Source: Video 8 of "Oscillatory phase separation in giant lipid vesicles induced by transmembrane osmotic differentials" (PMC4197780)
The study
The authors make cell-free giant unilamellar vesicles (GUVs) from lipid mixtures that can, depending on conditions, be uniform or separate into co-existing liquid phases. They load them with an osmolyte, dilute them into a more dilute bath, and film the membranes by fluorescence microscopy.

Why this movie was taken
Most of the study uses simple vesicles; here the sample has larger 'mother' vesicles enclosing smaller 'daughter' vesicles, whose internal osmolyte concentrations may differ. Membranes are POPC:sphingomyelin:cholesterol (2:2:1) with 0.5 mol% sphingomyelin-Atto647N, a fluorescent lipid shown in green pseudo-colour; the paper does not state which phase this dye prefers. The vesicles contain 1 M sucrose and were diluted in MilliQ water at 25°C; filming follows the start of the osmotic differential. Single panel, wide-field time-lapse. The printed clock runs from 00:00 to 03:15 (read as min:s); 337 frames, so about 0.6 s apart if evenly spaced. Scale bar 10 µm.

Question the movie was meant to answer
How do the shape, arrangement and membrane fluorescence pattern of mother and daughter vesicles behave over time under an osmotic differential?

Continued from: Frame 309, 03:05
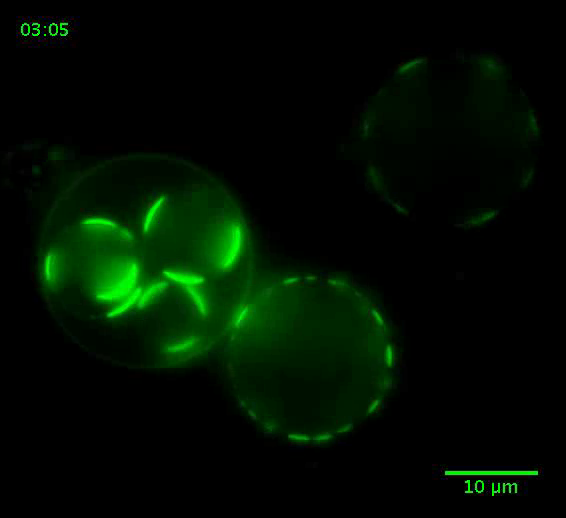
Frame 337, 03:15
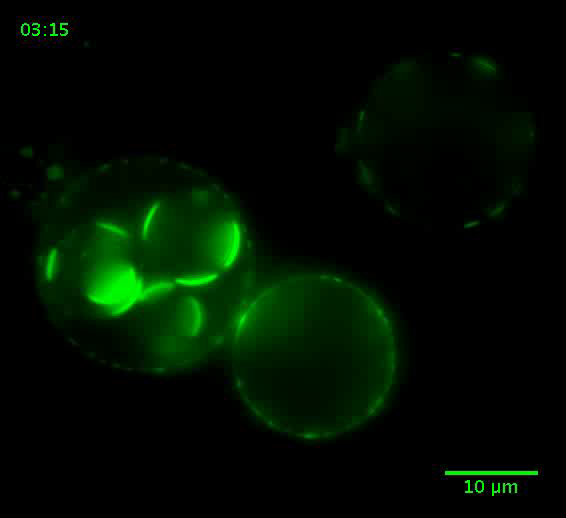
The expelled daughter now gives the most direct sign of venting in the record. At 03:10 her diameter drops from about 17.4 to 17.1 µm within a third of a second, a volume loss of roughly 6%, while the mother's contour beside her does not change, so focus is a poor explanation. Her arcs begin to smear in that same frame, her rim is nearly smooth by 03:12–03:13, and fine domains return by 03:15. Abrupt shrinkage followed by remixing is what a brief pore should cause, although the pore itself is not resolved. That onset follows the last by about 19 s, so depletion alone no longer explains her timing; the limiting step may vary between cycles. The arc facing the mother persists, perhaps a surviving domain.

The mother demixes a fourth time. Her contour is even through 03:08, gains faint Atto647N-rich specks at 03:10 and is dotted widely by 03:15, at an unchanged 23 µm. Her onsets, about 32, 28 and now 25 s apart, still show no slowing.

The daughters still inside keep the same few large domains, which slide and turn without dissolving, supporting a weaker osmotic load there. The neighbour's arcs shorten and shift, but defocus could explain this. These unsynchronised states fit each membrane answering its own osmotic imbalance.

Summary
Each vesicle is a closed sucrose compartment whose membrane passes water far more readily than sugar. In the likely cycle, water entry swells the vesicle and tenses its bilayer, which favours phase separation; a brief pore then vents solution, tension falls and the lipids remix until refilling starts the next round. The movie shows the phase changes directly and, in the clearest case, a sudden shrinkage as remixing starts; tension, pores and sucrose loss are inferred.

One daughter demixed near 00:07, smoothed by about 00:10 and demixed again by 00:14. The mother rounded up to about 23 µm, then expelled it between 00:19 and 00:21, leaving her slack and oval, about 22 by 19 µm. She became round again by about 01:00. The daughter kept cycling beside her, with onsets lengthening from 7–8 s apart to about 22 s, then 19 s at the end. The mother looked uniform in all recorded frames until 01:45, though 01:06–01:37 was not recorded, then demixed again near 02:17, 02:45 and 03:10. A neighbouring vesicle mostly remixed only partly, at intervals that grew from about 5 s to about 23 s. A brighter daughter inside the mother demixed and probably remixed at times, while one small vesicle's domain mostly persisted. By 03:15 the enclosed daughters held a few large domains.

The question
The movie answers much of it. It clearly shows repeated domain formation, coarsening and loss, out of step between compartments: at 00:29 the neighbour is spotted while the expelled daughter is nearly smooth, and at 03:15 fine specks on the mother and expelled daughter coexist with large domains on enclosed daughters. Arrangement changes clearly once, with the expulsion between 00:19 and 00:21. A second is likely at 01:54, when an inner vesicle vanished within a third of a second as the mother remixed, but its exit was not seen. Shape follows filling: the mother rounds up, goes oval at rupture, then rounds again. The best size evidence is at 03:10, when the expelled daughter shrinks abruptly by about 2% as her domains start to smear, while the mother beside her does not change. Earlier size changes are partly blurred by focus. No pore was resolved, and the osmolyte in each compartment was not measured, so the movie cannot prove that separate osmotic loads set the separate rhythms.

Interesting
1. The mother's visible cycling begins long after the expulsion, and her onsets are then 32, 28 and 25 s apart, without slowing. The rupture left her slack, so she may first have had to refill before tension could demix her; changed lipid composition, domains too small to see, or a cycle missed in the recording gap remain possible. Confidence is moderate for the slackness, low to moderate for the cause. Confocal imaging with a sealed-in soluble dye would show each venting.

2. The neighbour's large patches survive partial remixing, and dark inclusions appear within patches (neighbour, 02:34–02:47). Large domains may dissolve too slowly before tension returns, leaving a memory of earlier cycles. Confidence is moderate, limited by focus. Micropipette-controlled tension pulses of varied duration would test this.

3. Enclosed daughters keep large domains late in the movie while the expelled one cycles. The mother's lumen may shelter them from the bath. In related nested vesicles, daughters also held single large domains, demixing before the mother, which later demixed into many pulsating domains; there the authors suspected different lipid composition (PMC10859933). Confidence is low to moderate for the same reason. Setting lumen sucrose independently, or rupturing mothers with a laser, should show whether exposure starts cycling.

